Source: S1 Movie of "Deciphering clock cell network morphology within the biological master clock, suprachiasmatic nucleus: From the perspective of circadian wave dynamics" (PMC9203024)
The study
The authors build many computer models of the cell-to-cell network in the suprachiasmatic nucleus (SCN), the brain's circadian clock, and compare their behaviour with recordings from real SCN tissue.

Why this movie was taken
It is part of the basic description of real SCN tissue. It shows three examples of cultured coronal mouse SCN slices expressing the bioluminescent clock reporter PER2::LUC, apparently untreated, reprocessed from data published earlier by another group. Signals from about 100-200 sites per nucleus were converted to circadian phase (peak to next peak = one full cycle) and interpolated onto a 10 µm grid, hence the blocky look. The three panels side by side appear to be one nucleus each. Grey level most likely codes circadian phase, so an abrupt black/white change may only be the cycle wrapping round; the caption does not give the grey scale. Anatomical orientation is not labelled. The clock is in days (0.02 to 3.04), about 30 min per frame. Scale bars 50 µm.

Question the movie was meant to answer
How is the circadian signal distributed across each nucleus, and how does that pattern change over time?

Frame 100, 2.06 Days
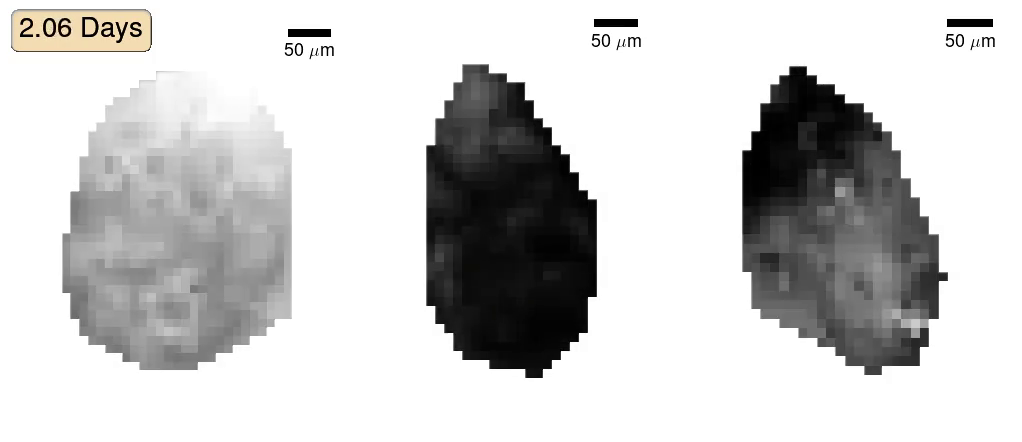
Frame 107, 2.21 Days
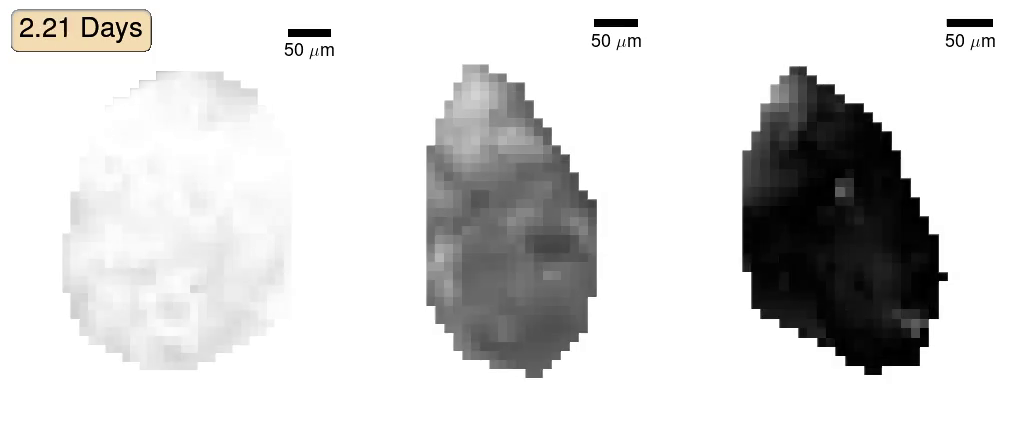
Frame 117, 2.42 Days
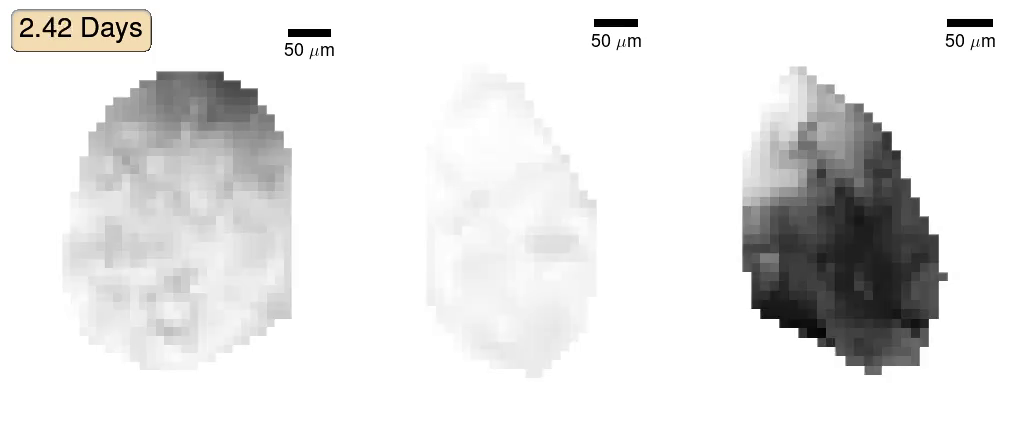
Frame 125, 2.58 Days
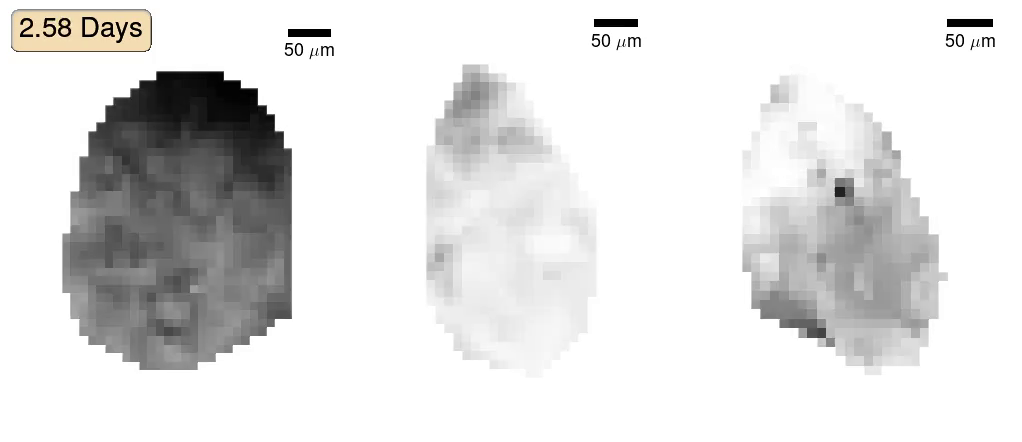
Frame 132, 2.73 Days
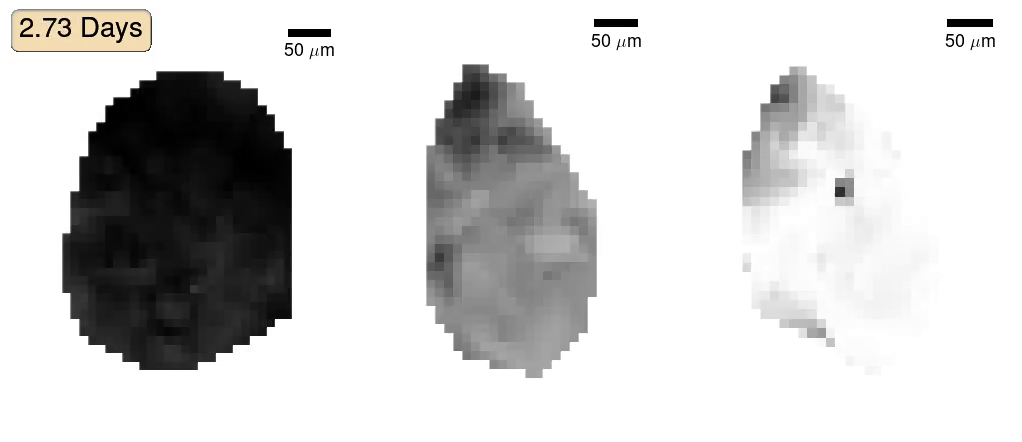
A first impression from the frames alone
One site appears to skip a cycle: its phase runs at about half speed among normally cycling neighbours. Frames: the site is pale at 2.00-2.17 while its neighbours go dark. It turns dark only near 2.50, stays dark at 2.58-2.85 while they are white, and is mid-grey at 3.04, so one cycle would last about 40 h. Inference: because phase is drawn from peak to peak, a missed PER2 peak near 2.7 explains this most simply. The peak could be missing because of noise or because the local rhythm really lost amplitude for a cycle. The site lies near the steepest local phase step, where conflicting inputs, or light mixed from early and late cells, could flatten the summed rhythm. A clock really slowed to 40 h among coupled neighbours is much less likely.

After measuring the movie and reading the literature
One site probably had a missed clock peak
One recording site in a brain-clock slice seems to take nearly two days over a single cycle, most likely because one daily peak there was never scored, though only the unavailable raw trace could prove it.

What cannot be settled comes first. Whether a PER2 peak was missing, small or merely unscored needs the raw light trace, which I could not reach. The cause is untested, and everything below concerns one site in one nucleus.

The slow site is real in the pixels. In nucleus 3 the square at x~840, y~192 peaks normally at frames 31 and 83, then falls slowly to a minimum at frame 121 and reaches only 95/255 at frame 147, while ordinary squares complete a further cycle. Only 3 of 484 squares have weak interior extrema, all here; none of 741 and 481 in the other nuclei. The squares around it are fixed mixtures of one slow component with normal neighbours, as interpolation from a single measured site would draw.

The component runs from frame 83.0 to about 172 (169-175), 44.6 h. The end is extrapolated 25 frames past the movie; on synthetic mixtures and on a truncated earlier cycle the extrapolation was good to about 2.5 frames. The start is the neighbours' peak. The end falls in the window shared by 304 of 438 well-fitted squares, and the length equals the sum of the two drawn intervals of squares peaking at frames 132-135. The paper defines phase by a straight line between successive maxima, so one unregistered maximum near 2.7 days gives this picture.

Some measurements weaken this. Within 2.5 squares only 6 of 12 end at 169-175: the left side agrees (median 173, n = 7), the right does not (median 191.5, n = 4). The right border belongs to a late-ending patch, and 98 of 438 squares in the nucleus end after frame 178. The shared end may be a boundary or common event, since ends are compressed in this nucleus (slope 0.38, against 1.06 a cycle before) and not in the others. The timing argument is therefore suggestive, and the missed-peak reading gets about 0.85. The proposed steep phase border is not supported (percentiles 15, 46, 68).

It was not seen in S3 before perturbation (3 of 4,600 pixels, at the clock label) or S2 (0 of 2,714), but that trough-interval measure cannot see a skip at a recording's end and does not flag this site either. The main evidence of absence is within S1, by amplitude.

Of the source paper I opened Figs 1 and 5 and read S1 Text and the main text by keyword; S1 Fig was unavailable. The nearest opened study, PMC5179103, keeps only 20-28 h intervals and would drop such a trace. What remains new is a small methodological caution. A genuine skipped cycle is possible, and unsupported.

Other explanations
1. True one-cycle loss of the local PER2 rhythm (0.15, as a cause of the missed peak): cannot be excluded, because phase maps discard amplitude. No measurement supports it; the steep-border mechanism is not supported.
2. Locally slowed clock, ~44 h (0.05): against it, normal earlier timing, start with neighbours and end in the window of most of the nucleus. The right-hand neighbours' late ends (median 187-191.5) leave a little room, as local timing there is itself disturbed.
3. Signal too weak throughout (0.06): peaks 1 and 2 were scored at ordinary times, so a signal existed earlier; marginal signal remains possible.
4. End near 170 is a common boundary (record end or a shared event), not each site's own peak: plausible in nucleus 3, where ends are compressed (slope of end against start 0.38, against 1.06 the cycle before; 346 squares with early ends), but 98 of 438 end later, and nuclei 1 and 2 show slopes 0.98 and 1.03. It removes the weight of the shared end but still leaves the ~132 peak unregistered.
5. Frame splicing, compression or display fault (0.01): no duplicates, smooth curves.

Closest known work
Nearest opened: PMC5179103, single-cell PER2::LUC in SCN slices. Same: cell-like sites, cycle-to-cycle intervals. Differs: traces are smoothed and kept only with intervals of 20-28 h, so a 44 h interval would be removed. What is left as new: nothing biological; only the concrete illustration, in one site, that an unfiltered peak-to-peak map can draw a false slow oscillator.
PMC9543151 (opened): a similar filter, at least 3 cycles of 20-28 h.
PMC2953532 (opened): Bmal1-null SCN with noise-driven irregular PER2 rhythms, ~14-30 h; mutant tissue and many cycles.
PMC11918361 (opened): SCN slice phases; no skipped cycles in the passages read.
Abel et al. 2016 (data source; PMC4843423 from memory): could not be opened.

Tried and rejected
My first wording, that the site ends 'when its neighbours peak', was too broad: the later local test supports it for the left-hand and lower neighbours, not the right, and I narrowed it. Non-linear fit of all squares: no output, replaced by library fits; the first of these held nucleus 2 at its lower bound and was rerun. A 'no peak for >30 h before the end' count gave 24 squares in nucleus 3; outside the central group these are mostly late patches that may be peaking as the movie ends, so they are not counted as skips, but neither are they shown to be normal. A half-cycle trough survey (>36 h) flags no square in nucleus 3, this site included, because it has only one late trough: the S2 and S3 negatives use trough intervals, so that measure would miss a skip at the end of a recording. S3 after perturbation (766 long intervals) was set aside because of phase singularities and overlay dots.

